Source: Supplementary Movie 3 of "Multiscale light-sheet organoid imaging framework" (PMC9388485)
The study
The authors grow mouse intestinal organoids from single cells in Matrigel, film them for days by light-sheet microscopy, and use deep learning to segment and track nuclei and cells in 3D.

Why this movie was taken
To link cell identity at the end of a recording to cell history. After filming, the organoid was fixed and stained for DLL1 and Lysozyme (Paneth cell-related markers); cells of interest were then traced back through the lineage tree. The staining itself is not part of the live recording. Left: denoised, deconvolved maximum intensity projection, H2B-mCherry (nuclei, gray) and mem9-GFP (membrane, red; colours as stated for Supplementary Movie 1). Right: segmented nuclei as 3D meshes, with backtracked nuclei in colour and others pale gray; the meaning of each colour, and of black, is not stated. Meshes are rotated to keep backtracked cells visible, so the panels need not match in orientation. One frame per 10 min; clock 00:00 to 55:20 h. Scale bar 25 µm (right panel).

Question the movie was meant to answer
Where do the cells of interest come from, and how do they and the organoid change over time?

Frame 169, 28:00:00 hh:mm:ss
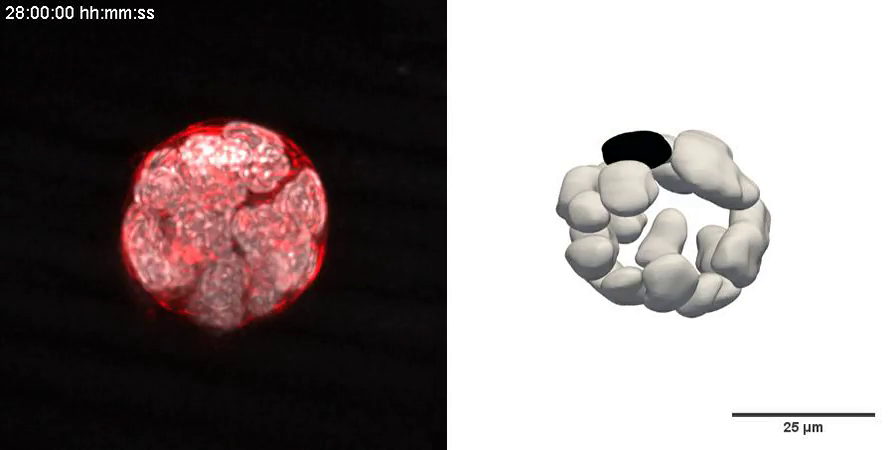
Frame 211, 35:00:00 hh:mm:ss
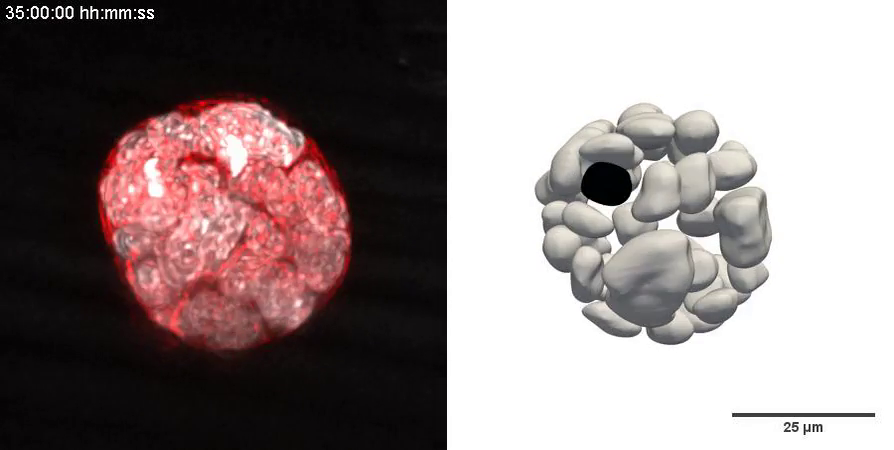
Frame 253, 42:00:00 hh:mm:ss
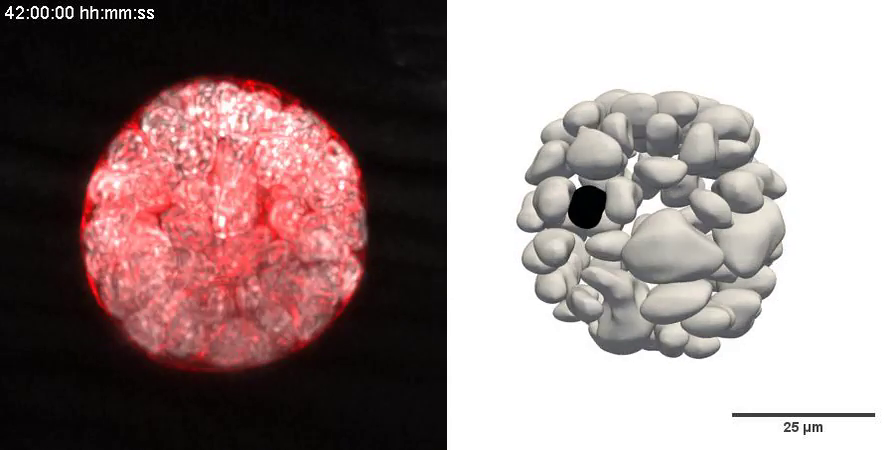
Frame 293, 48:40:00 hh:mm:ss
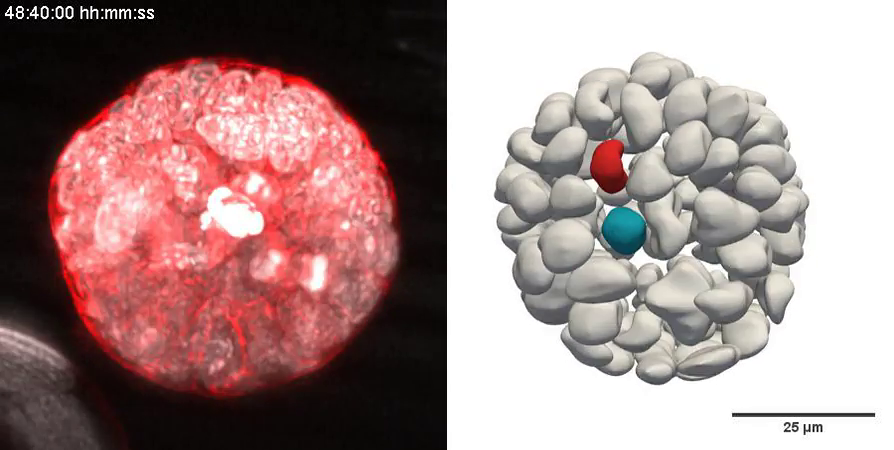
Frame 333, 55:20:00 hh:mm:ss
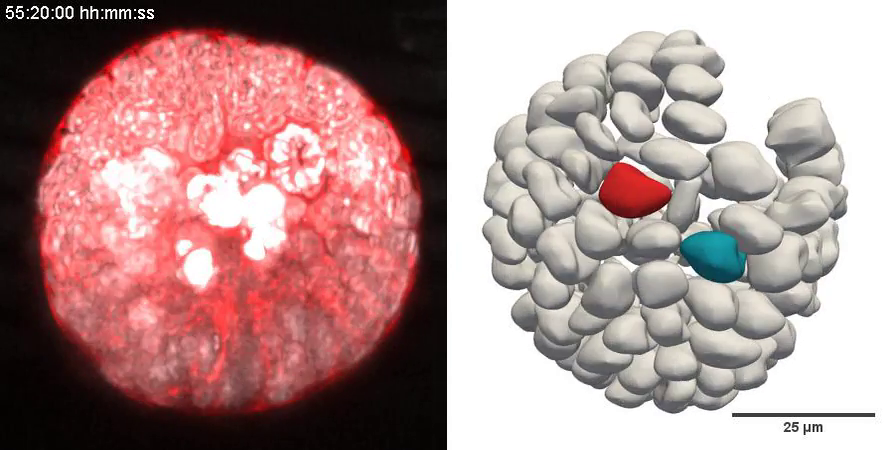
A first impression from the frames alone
A giant cell seems to die as it enters mitosis. At 48:50-49:00 the giant nucleus above the central body shows bright thread-like chromatin resembling prophase. By 49:40-50:30 a large compact mass fills the centre and no pair of daughter sets is seen. This comes about 8-9 h after the giants divided at 40:20-41:00. It could be mitotic catastrophe: a polyploid daughter attempts another division and dies. Alternatives are direct apoptotic condensation, or two unrelated objects overlapping in projection. If real, the organoid tolerates polyploid cells for a few generations and then removes them at mitosis.

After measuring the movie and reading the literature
Giant nuclei collapse beside the organoid's cavity
In one growing intestinal organoid, probably three of four oversized nuclei collapsed into bright bodies near the central cavity within about two hours; whether they were entering division could not be tested, and the paper already reports that such cells are often lost.

What cannot be settled comes first. This is a maximum projection every 10 minutes, without depth, nucleus tracking or a death or mitosis marker. Whether the giant nuclei were entering division when they collapsed is therefore untested.

Organoids grown from single cells often contain a cell that fails to split, and its descendants have oversized nuclei. Here two giants go through a readable mitosis at 40:10-41:00, with speckles, rosette, plate and about four separate masses. That is the only control for what follows.

The first reader saw a giant nucleus turn bright and thread-like at 48:50-49:00 and a compact mass take over the centre. The sequence is there, but it is not one event. A pale giant beneath had collapsed between 47:40 and 47:50, making the bright body used as a landmark. At 48:50 part of the upper object saturates and a hollow ring soon lies below a nucleus that is still visible. That nucleus appears as a compact ball at 49:20, and by 49:40 one large central body is left. It rounds into lobes (solidity 0.64 to 0.93), then becomes irregular again after about 53:00 (0.66-0.73). A fourth giant at the left stays to 55:20. My tally is three of about four in one organoid, with identities inferred.

Before the control mitosis, saturation over the giant climbed from 0.02 to 0.47. Before the collapse it varied between 0.11 and 0.20, then jumped to 0.38. That argues against a prophase, but weakly: the late baseline is close to the control's prophase value of 0.22, there is one control, and texture barely rose even there. Ring-like and lobed condensation resembles apoptosis (established knowledge), and no plate or daughters appear. Threads and the 7-9 h interval since the last division suit mitotic failure. I put apoptotic-type death with luminal loss at about 0.60, mitotic catastrophe at 0.25 and overlap in projection at 0.10.

The source paper already holds the central fact. Its backtracking example contained repeated failed divisions, and about 46% of merged progeny are extruded into the lumen against 5% of other cells. In Fig. 4g this recording's merging branch seems to stop at about 47-50 h. That agrees with the collapses but sits badly with a surviving fourth giant, so either my count or my reading of blurred rows may be off. Movie 4 gives one example of such loss, after a completed division.

What remains is small: the close timing of three collapses in one organoid, and an open question about cell-cycle phase that z-planes from 47:00 to 50:00 and the resolved tree could answer.

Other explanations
1. Mitotic catastrophe (the first reader's reading), about 0.25. FOR: 7-9 h after the last division; condensed mitotic figures in neighbours at f294-311 (seen, not counted); thread-covered ball at f297. AGAINST: no measured ramp in condensation (weak test, see above); hollow ring within 10-20 min; no plate; previous giant interval about 10.5 h. Size does not decide: 2432 px against 6531 px for the upper rosette and 2754-3002 px for the lower giant's plate.
2. Overlap in projection, central mass not from the giants, about 0.10. FOR: no depth; at f294-296 a giant is still visible above a ring. AGAINST: the saturated mass first appears at the giant's own position; the upper giant does not return in f299-333; the body (about 3250-4400 px) exceeds other saturated objects in f300-320 (at most 1636 px).
3. Normal mitosis misread, or display scaling, about 0.05. AGAINST: no daughters, bright body present to the end. Phototoxicity as the cause is untested.

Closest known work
PMC9388485 (the source; the only paper opened): same organoid and the same fate, loss of failed-cytokinesis progeny into the lumen. Left over: the timing of the three collapses in this organoid and the untested question of cell-cycle phase. Abstract openings only, not opened: PMC8656038 (mitotic catastrophe leading to apoptosis, general), PMC7852673 (caspase-2 and removal of polyploid cells), PMC11735404 (death at attempted division after DNA breaks), PMC5702049 and PMC6023609 (division in intestinal organoids).

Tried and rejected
Ball size as a mitosis test: inconclusive. Fine texture as a prophase detector: weak even in the control. Saturated fraction: works in the one control but has a high late baseline. Mesh panel: rotated, giants could not be matched to the left panel. Membrane signal (R minus G): saturated, uninformative. Late Movie 1 frames: black in this crop. Neighbour mitoses were not counted, so the link to a division wave is visual only.

